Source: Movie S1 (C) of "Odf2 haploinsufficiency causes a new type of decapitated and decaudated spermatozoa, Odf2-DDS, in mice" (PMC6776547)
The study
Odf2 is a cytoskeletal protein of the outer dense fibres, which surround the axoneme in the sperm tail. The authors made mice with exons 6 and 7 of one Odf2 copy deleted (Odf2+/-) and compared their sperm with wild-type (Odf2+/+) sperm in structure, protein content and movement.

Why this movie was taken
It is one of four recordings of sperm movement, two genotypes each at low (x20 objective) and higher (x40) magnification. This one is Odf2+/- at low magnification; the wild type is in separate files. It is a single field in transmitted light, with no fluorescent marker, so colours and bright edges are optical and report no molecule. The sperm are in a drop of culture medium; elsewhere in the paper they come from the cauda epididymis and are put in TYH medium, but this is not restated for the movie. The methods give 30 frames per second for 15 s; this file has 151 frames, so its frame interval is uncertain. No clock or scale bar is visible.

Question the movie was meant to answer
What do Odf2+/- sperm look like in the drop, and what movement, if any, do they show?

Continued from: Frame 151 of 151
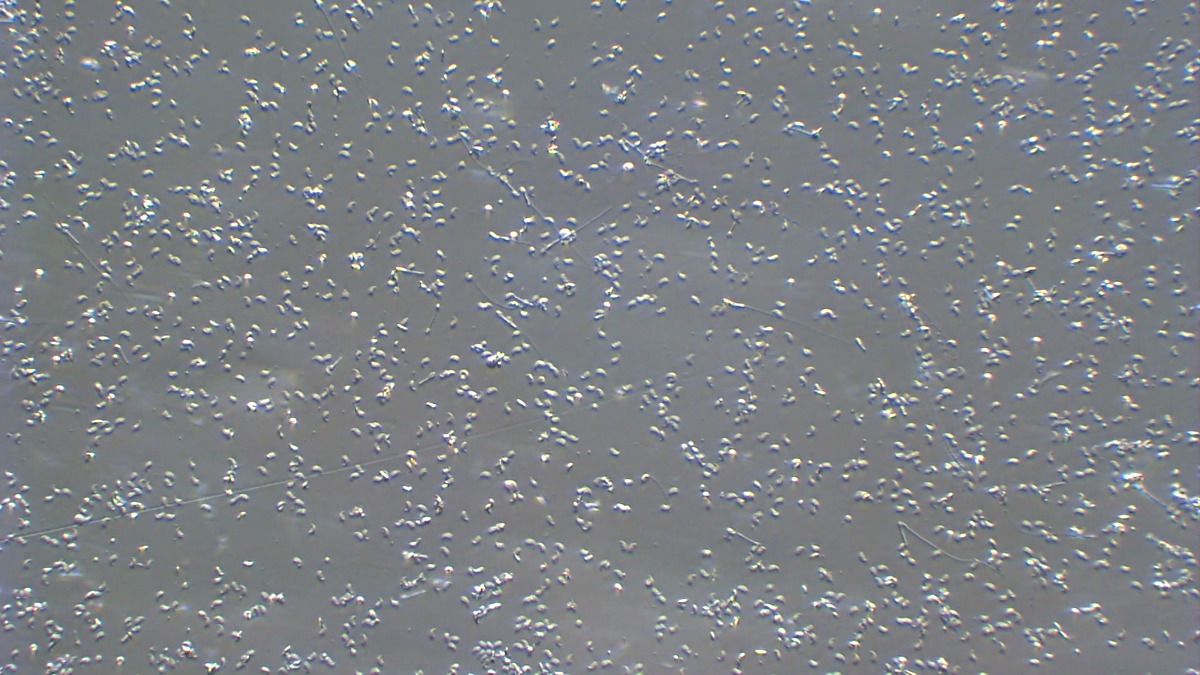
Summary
A mouse sperm swims when dynein bends the tail's axoneme and the neck passes that force to the head. Outer dense fibres, which contain Odf2, stiffen the tail. Here most Odf2+/- sperm appear from frame 1 as separate heads, more than a thousand of them, which stay almost still to frame 151, probably settled or stuck on the glass. A minority of tails remain active, and at least seven swim. One can be followed from frame 1 to 151, bending from side to side with its thick part in front and travelling roughly six times the length of a still tail. Others cross parts of the field on different headings (frames 1–53, 1–100 and 123–151, for example), which rules out a common current. Some tails work without headway: the left-edge tail swings repeatedly in place, and another in the left part of the field turns on the spot about once every 46 frames. Others, such as the hooked filament, never beat. None of the moving tails shows a clear head. I give frame numbers because the frame interval is uncertain.

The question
The movie answers the question fairly well. Most Odf2+/- sperm look like heads without visible tails, with a smaller number of separate tails (frames 1 and 151). The heads are immotile. Some tails swim (best seen at frames 52–92 and 103–151), some bend in place (frames 40–71 and 92–110) and some are still. I saw no sperm with a clearly attached head swimming. The authors' legend calls the heads tailless and immotile; describing the x40 film, it calls the tails lethargic with no significant forward motility. In this field several tails do advance, though I have not compared their speed with normal sperm. In the authors' wild-type film at the same magnification, nearly all the sperm move and there is no such layer of still heads, so the separation goes with the genotype in these two samples. One film of each cannot exclude differences in handling or focal depth. Thin or out-of-focus tails and necks can be missed, and many frames nearly repeat the one before, so I give no beat frequency.

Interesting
1. Tailless-looking heads seem to be the large majority, not about half. If each spermatid depended only on its own Odf2 allele, about half might be spared. Products shared through cytoplasmic bridges, or harsh handling, could affect all. Yet in mouse chimaeras carrying an Odf2 gene trap, spermatids joined by bridges differed in their fibres, bent tails were the main sperm defect, and a second gene-trap line was fertile (PMC2894780), so the allele may matter. Confidence is moderate for the observation, low for the cause. Test: genotype single heads, and compare alleles in epididymal sections and after gentle release.

2. Visible tails are far fewer than heads. Swimming tails may have left this plane for the depth of the drop, where blurred streaks appear, while heads sank, or tails may have been lost earlier. Confidence is moderate. Test: stain DNA, tubulin and mitochondria, count through the whole depth, and locate the break by electron microscopy.

3. Some headless tails swim, some turn or swing in place and others stay rigid. Headless tails from Oaz3-null mice also swim (PMC2763286), so the head is not needed for the beat. The tails here may differ in ATP, membrane integrity, fibre structure or adhesion. Confidence is high for the difference, low for the cause. Test: high-speed imaging on non-stick glass, viability staining, and ATP reactivation of demembranated tails from both genotypes.

